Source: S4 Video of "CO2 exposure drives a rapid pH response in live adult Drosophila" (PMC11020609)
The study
The authors use a genetically encoded pH sensor, tpHusion, to follow intracellular pH in the ovaries of living, intact adult Drosophila females given a pulse of CO2, comparing control flies with flies lacking the Imaginal disc growth factors (Idgf-null).

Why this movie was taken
It is one of the control flies (y w;; tpHusion). The fly is glued by its ventral abdomen to a glass-bottom dish, slightly flattened, and an egg chamber is imaged by confocal microscopy through the cuticle. The sensor is expressed ubiquitously and tethered to the plasma membrane. Green is superecliptic pHluorin, which is brighter at higher pH; magenta is FusionRed, which is relatively insensitive to pH. The yellow outline marks the region of main-body follicle cells where each channel was measured. Single merged panel, one frame every 15 s for 10 min (clock printed as min:sec). 100% CO2 is turned on at 1 min and off at 2 min. Scale bar 50 µm.

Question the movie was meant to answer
Does intracellular pH in the follicle cells change in relation to the CO2 pulse, and if so, when and how?

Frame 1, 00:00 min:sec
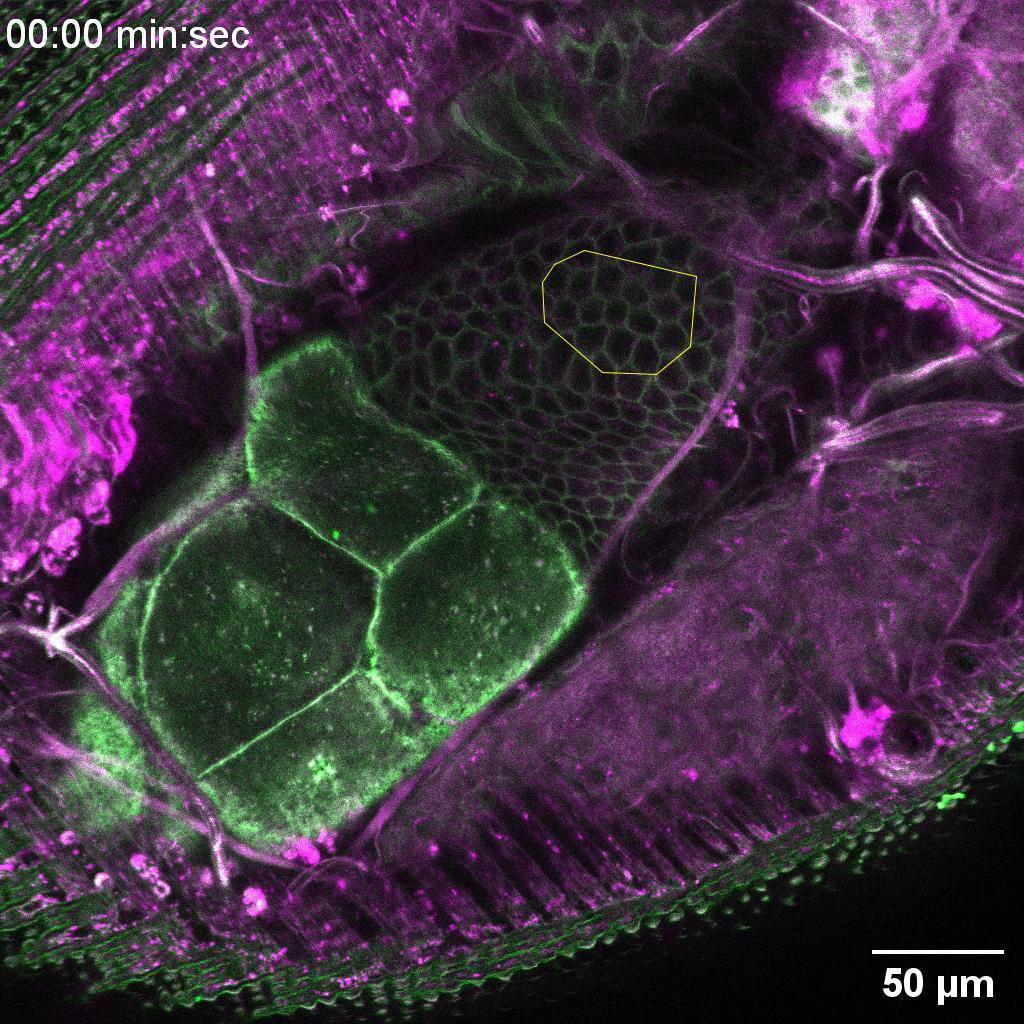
A vitellogenic egg chamber, probably around stage 10, sits in the abdomen of a living female, still supplied by her own air tubes and hemolymph. Its large nurse cells, outlined by sensor at their shared membranes, make cytoplasm for the oocyte; a sheet of main-body follicle cells, a honeycomb of small polygonal outlines, covers what is presumably the oocyte and will secrete yolk proteins and eggshell. Branching tubes draped over the chamber look like tracheae, which carry gas directly to insect tissues, so inhaled CO2 should arrive quickly. CO2 crosses membranes and hydrates, with carbonic anhydrase speeding the reaction, to bicarbonate and protons; buffering and acid–base transporters oppose the resulting acid load. The pulse therefore tests how far follicle-cell pH moves and how well it recovers.

The fly is now breathing air, one minute before the pulse, so this is the resting state. Nurse-cell membranes give strong pHluorin signal, while follicle-cell outlines are fainter but clearly pHluorin-positive, as expected if the cytosol is not strongly acidic. The difference between the two cell types may reflect sensor amount or optical depth as much as pH, so each cell's later pHluorin change relative to FusionRed is the useful measure.

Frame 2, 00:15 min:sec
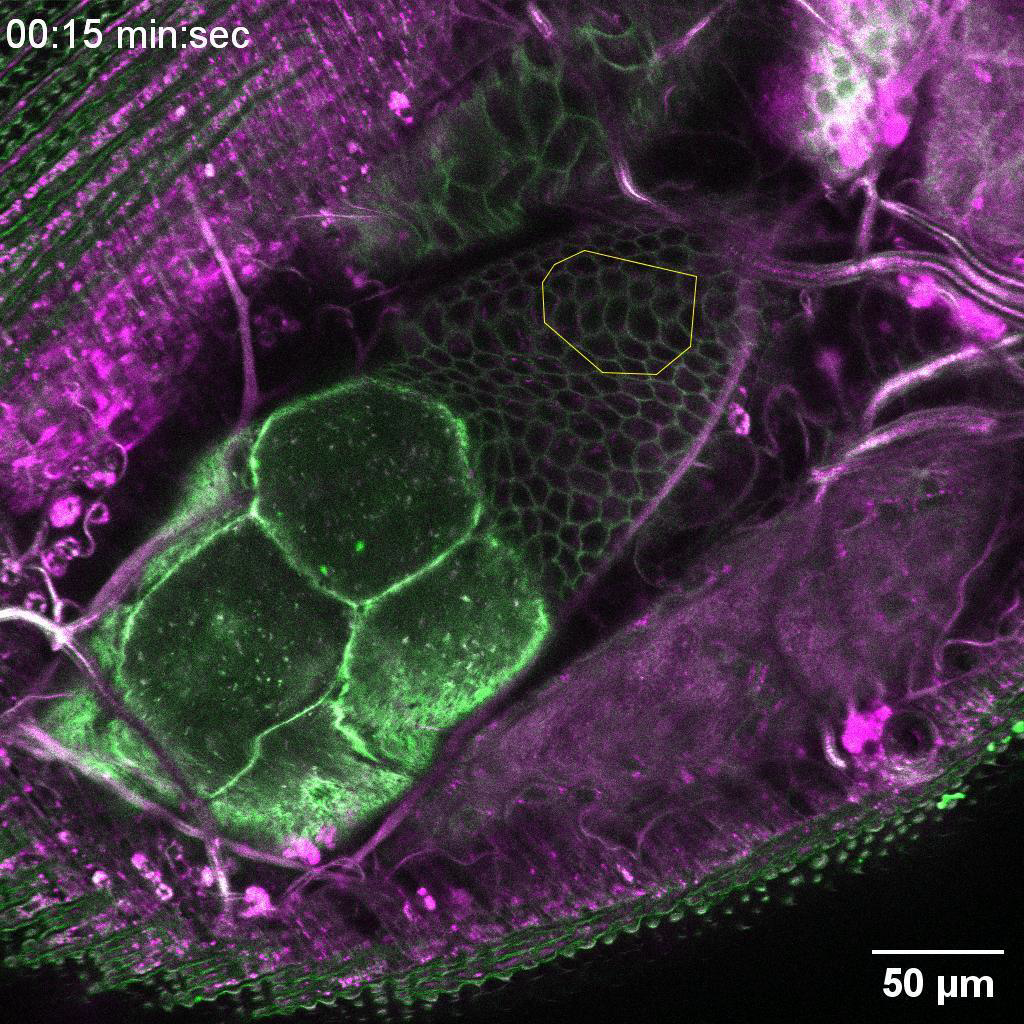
The living ovary shifts and deforms within the female while she still breathes air. The nurse-cell cluster has been displaced by about 10 µm relative to the overlying tracheae: the nurse cell nearest the follicle sheet now presents a rounder profile, and a once-straight membrane between two neighbours is bent. An adjacent epithelium, folded into narrow stripes at 00:00, opens into broader polygons, so another soft tissue is deforming too, while the cuticle stays put, so the movement is internal. Contraction of the muscle sheaths around the ovarioles and ovary is the probable cause, with gut or body-wall movement as alternatives. Fifteen seconds is too quick for growth, and a changed optical section probably accounts for part of the new outlines.

Main-body follicle cells keep their faint pHluorin-positive outlines, with no clear change in balance against FusionRed, consistent with steady resting pH. Because the sheet slid, the fixed outline now samples partly different cells, so small brightness differences there should not be read as pH changes.

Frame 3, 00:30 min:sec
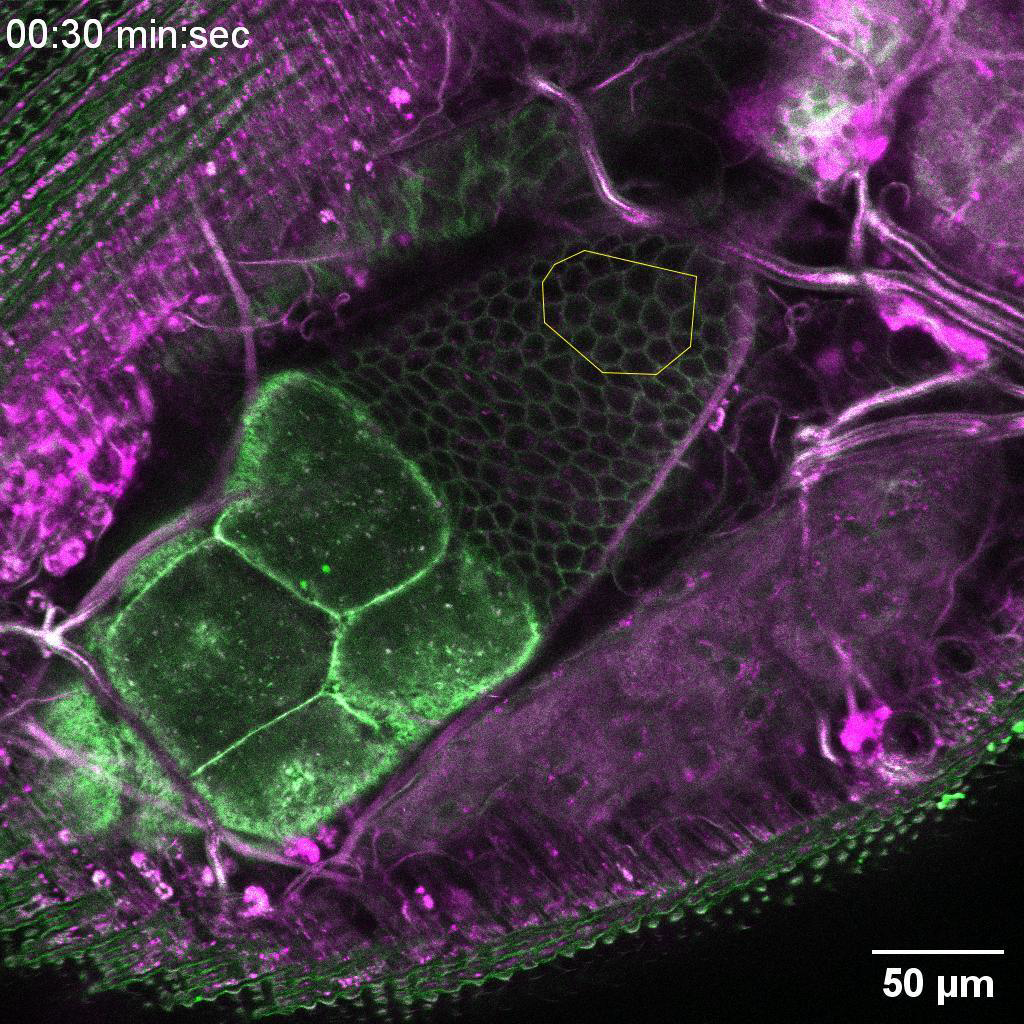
The egg chamber recoils from the deformation seen 15 s earlier, still in air, half a minute before the CO2. The nurse-cell membrane that had buckled is straight again, as if a compressive load had been released. That reversal favours a passing squeeze, probably a contraction and relaxation of the ovarian muscle sheath, over any lasting remodelling, although gut or body-wall movement could do the same.

The nurse cell nearest the follicle sheet has shifted about 16 µm away from it, carrying two bright internal puncta along, so this is the same cell. It is no longer round: its outer end bulges past a strand, trachea or muscle, that pinches its flank, showing how soft these large cells are. Neighbouring tissue with large globules, probably fat body, has also moved.

Follicle-cell outlines remain pHluorin-positive with no convincing shift against FusionRed, so the baseline looks steady despite the motion.

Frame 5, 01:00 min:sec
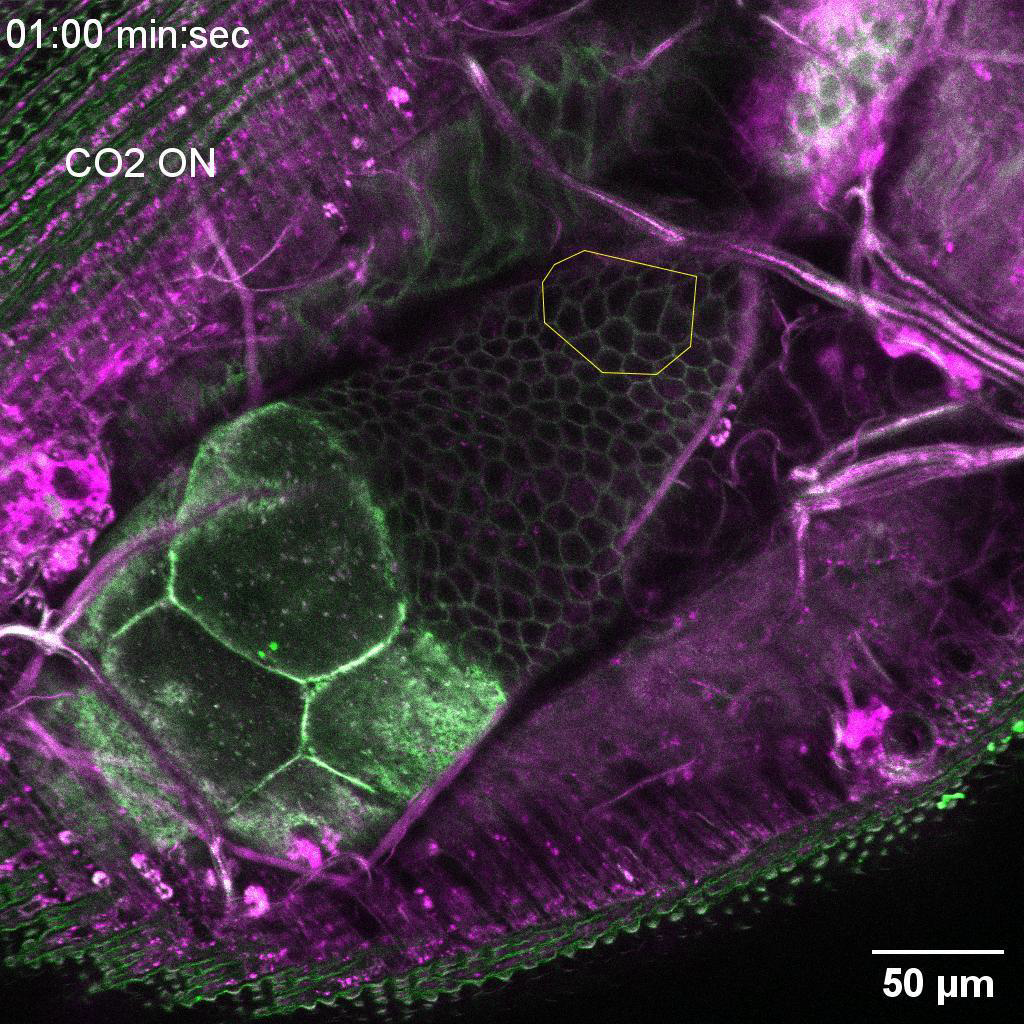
The CO2 has just been switched on, and the follicle cells are already beginning to acidify. In the measured region pHluorin has dropped by about a sixth since 00:45, while FusionRed in the same outlines is unchanged, and the rest of the sheet shifts the same way. In the nurse cells, cortical patches that were strongly pHluorin-positive 15 s earlier now show relatively more FusionRed. This is the direction expected as CO2 forms protons faster than buffers and transporters remove them. The baseline had varied by only a few percent through larger movements, and a changed optical plane should dim both fluorophores, so focus explains this poorly. The step is small, as expected when gas has had so little time to act.

The nurse cells barely advanced until 00:45, then slid roughly 30 µm away from the far end of the follicle sheet, judging by the paired puncta. The follicle sheet near that end scarcely shifted, so the chamber probably lengthened or tilted, most likely through continued ovarian muscle activity. Movements like this occurred before the gas, so it need not be a CO2 response.

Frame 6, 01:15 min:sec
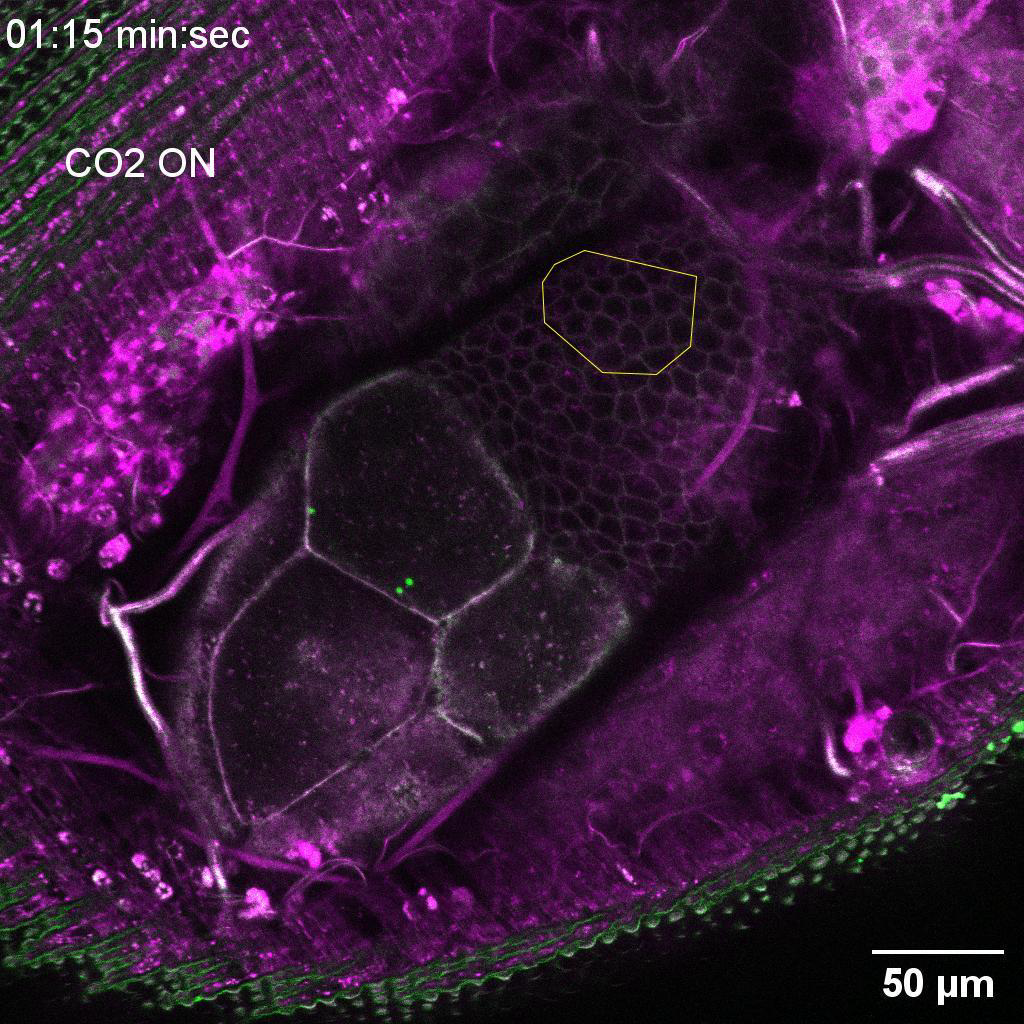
The follicle cells are now acidifying clearly, within about 15 s of CO2 onset, and the nurse cells and neighbouring tissues with them. Nurse-cell membranes have lost most of their pHluorin excess over FusionRed, and follicle outlines that were faintly pHluorin-positive are now nearly neutral or FusionRed-dominated. FusionRed persists in the same membranes, while the cuticle and the paired nurse-cell puncta stay bright, so neither defocus nor weaker detection readily explains the loss. The puncta are probably autofluorescent or otherwise shielded from cytosolic pH.

So fast and widespread a fall fits CO2 arriving through the tracheae, diffusing into cells and hydrating to bicarbonate and protons faster than buffers and acid extruders can compensate.

The nurse-cell cluster has also swung back nearly 60 µm toward the follicle sheet's far end, reversing its earlier slide. Ovarian or body-wall muscle probably drives this; a CO2 effect on muscle is possible but unproven. The outlined region again samples different follicle cells, but the shift extends across the sheet.

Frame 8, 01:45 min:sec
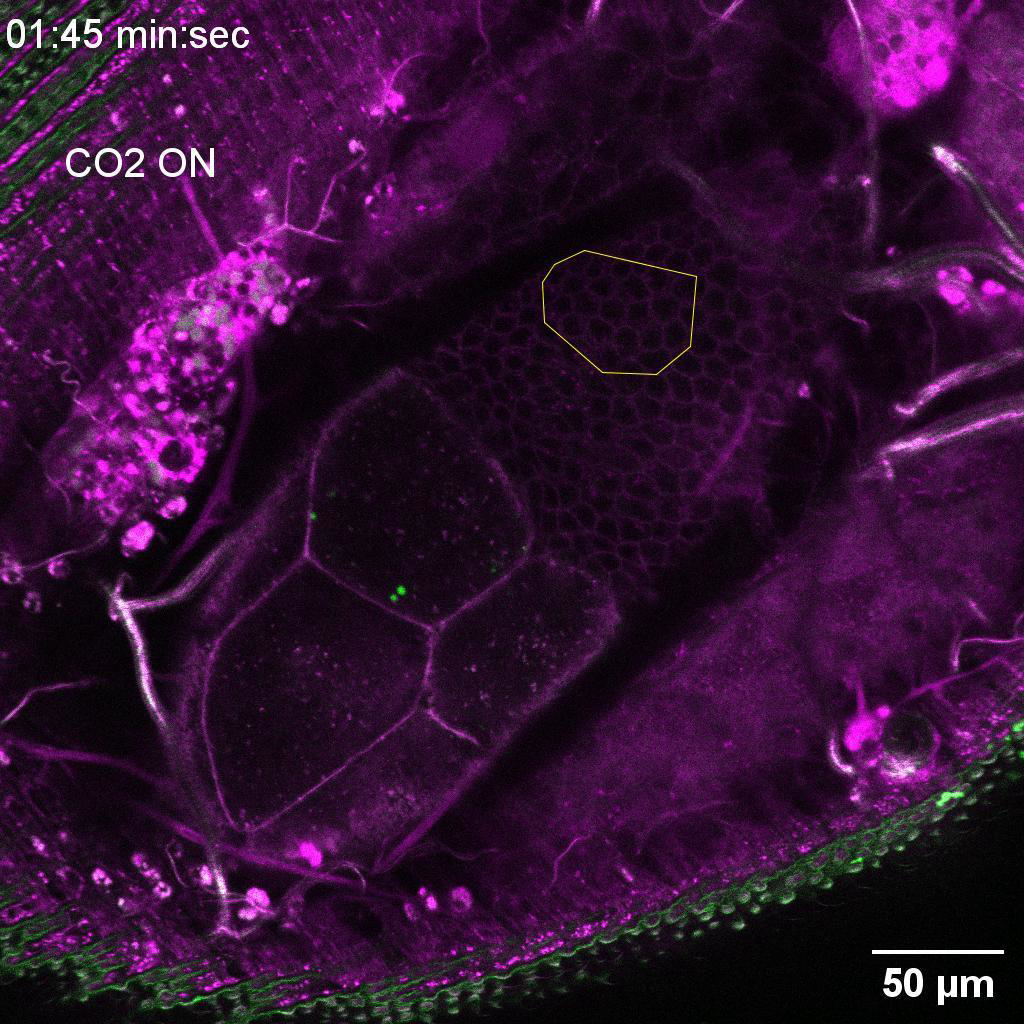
The follicle cells keep acidifying while CO2 flows. At 01:15 their outlines still carried some pHluorin, so that fall was only partial. By 01:30 FusionRed dominated, and now only about a tenth of the resting pHluorin remains in the measured region. Nurse cells and the neighbouring epithelium follow the same course, their membranes passing from mixed signal to nearly FusionRed alone. FusionRed keeps most of its brightness and the cuticle stays bright, so protonation quenching pHluorin explains this better than lost sensor or defocus. CO2 entry and hydration are evidently still outpacing buffering and acid extrusion. The later step looks smaller, perhaps because cell CO2 is nearing equilibrium or because pHluorin is already close to its dim limit; without calibration the pH value remains unknown.

The chamber is also much quieter: the paired nurse-cell puncta have moved less than 5 µm in 30 s. CO2 is known to immobilise flies, so muscle inhibition is plausible here, though a chance pause would look the same. Block of motor synapses alone may not explain a still ovary, because isolated ovarioles contract by themselves and each genital-tract organ has its own myogenic rhythm (PMC1526757).

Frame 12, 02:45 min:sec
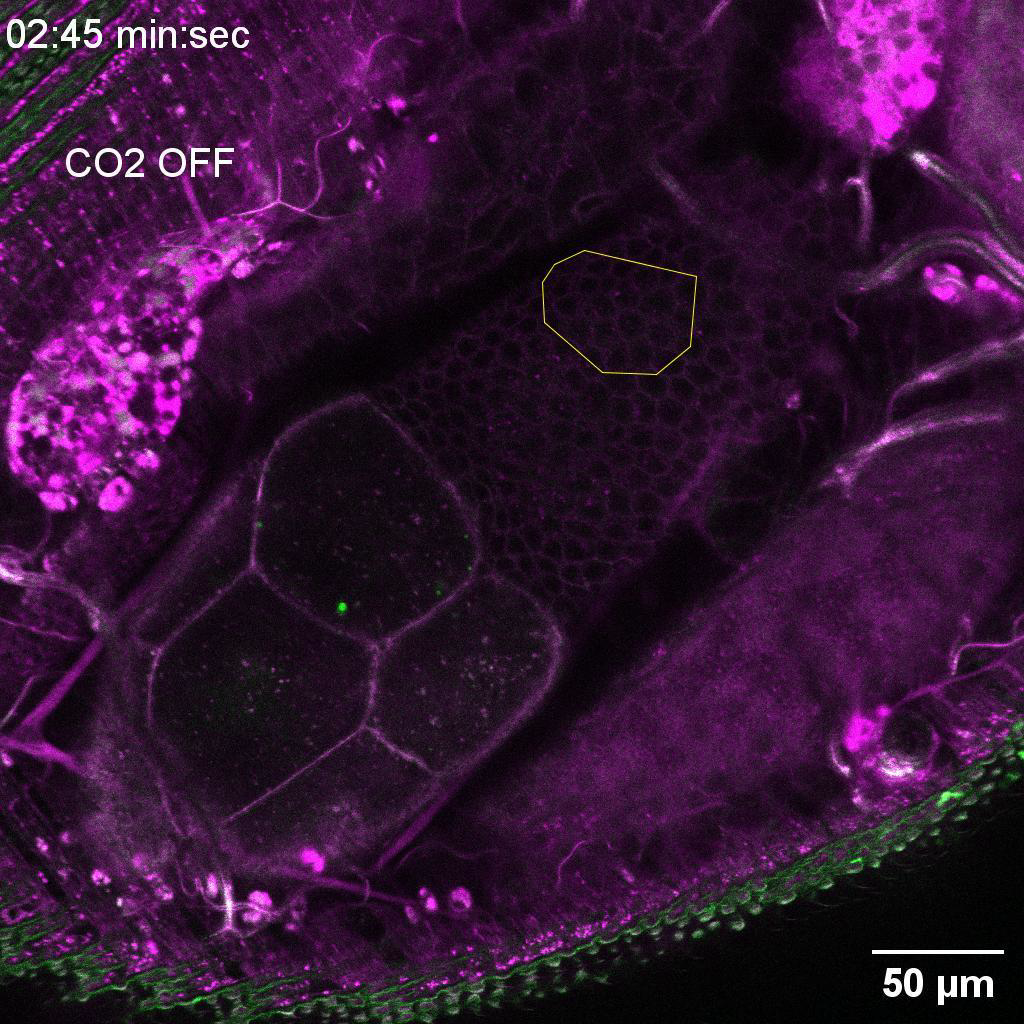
The follicle cells remain acidified 45 s after the gas was switched off, but they are already recovering. Their pHluorin was lowest at 02:00, about a tenth of rest, rose slightly by 02:15, and has now reached roughly a fifth of rest while FusionRed stays level, so the outlines still look FusionRed-dominated. The nurse cells turn at the same time: their membranes begin to regain pHluorin relative to FusionRed at 02:15 and now carry a mixed signal, still well short of rest. Because this is a steady change in balance, dimming or a new optical plane alone explains it poorly. As CO2 leaves through the tracheae, bicarbonate and protons should recombine and relieve the acid load; acid extrusion may add to this. The slow start probably includes flushing gas from the dish and tracheae.

Movement returns on a similar schedule. The nurse-cell puncta barely move until 02:15, then travel roughly 9 µm and 18 µm in successive 15 s steps, while the neighbouring fat body and tracheae also shift. Quiet during CO2 and motion after it strengthen the case for reversible muscle paralysis over a chance pause.

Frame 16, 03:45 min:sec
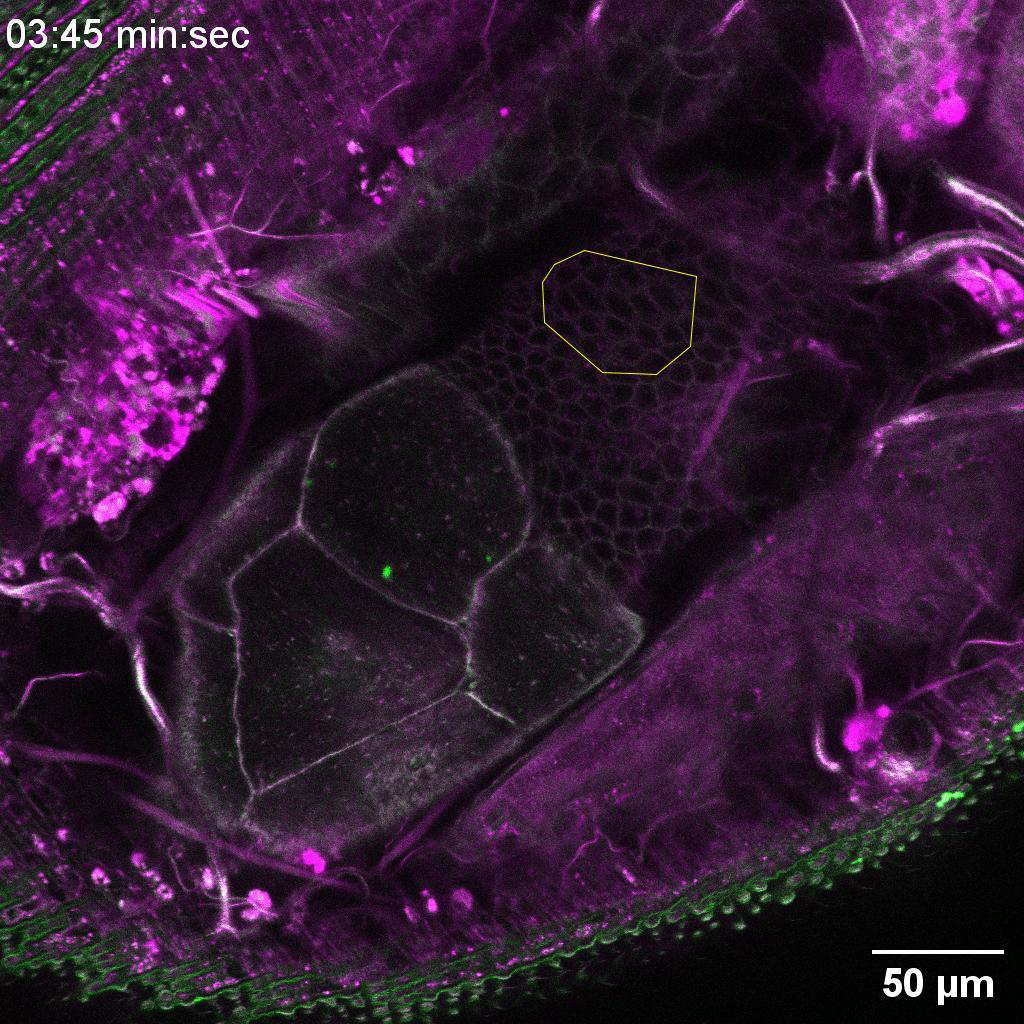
The follicle cells are continuing to recover, with their pH probably rising as CO2 washes out and bicarbonate recombines with protons. Their outlines pass gradually from FusionRed-dominated to more neutral, most clearly beside the nurse cells, while those in the measured region still lean toward FusionRed. Nurse-cell membranes have reached a nearly balanced signal, and the neighbouring epithelium is following. None has regained the resting pHluorin excess, so recovery is incomplete 1 min 45 s after gas-off and slower than the fall. Slow gas clearance could account for this; acid extrusion may contribute but is not separable here.

The tissues are vigorously mobile again. By 03:15 the chamber's flank is indented beside a kinked fibrous band, probably muscle, and a nurse-cell membrane bows inward; by 03:45 both have sprung back, and the lower nurse cells have shifted about 30 µm toward the oocyte end. This fits renewed contractions after paralysis. pHluorin recovers progressively through both squeeze and release, so movement alone is an unlikely cause.

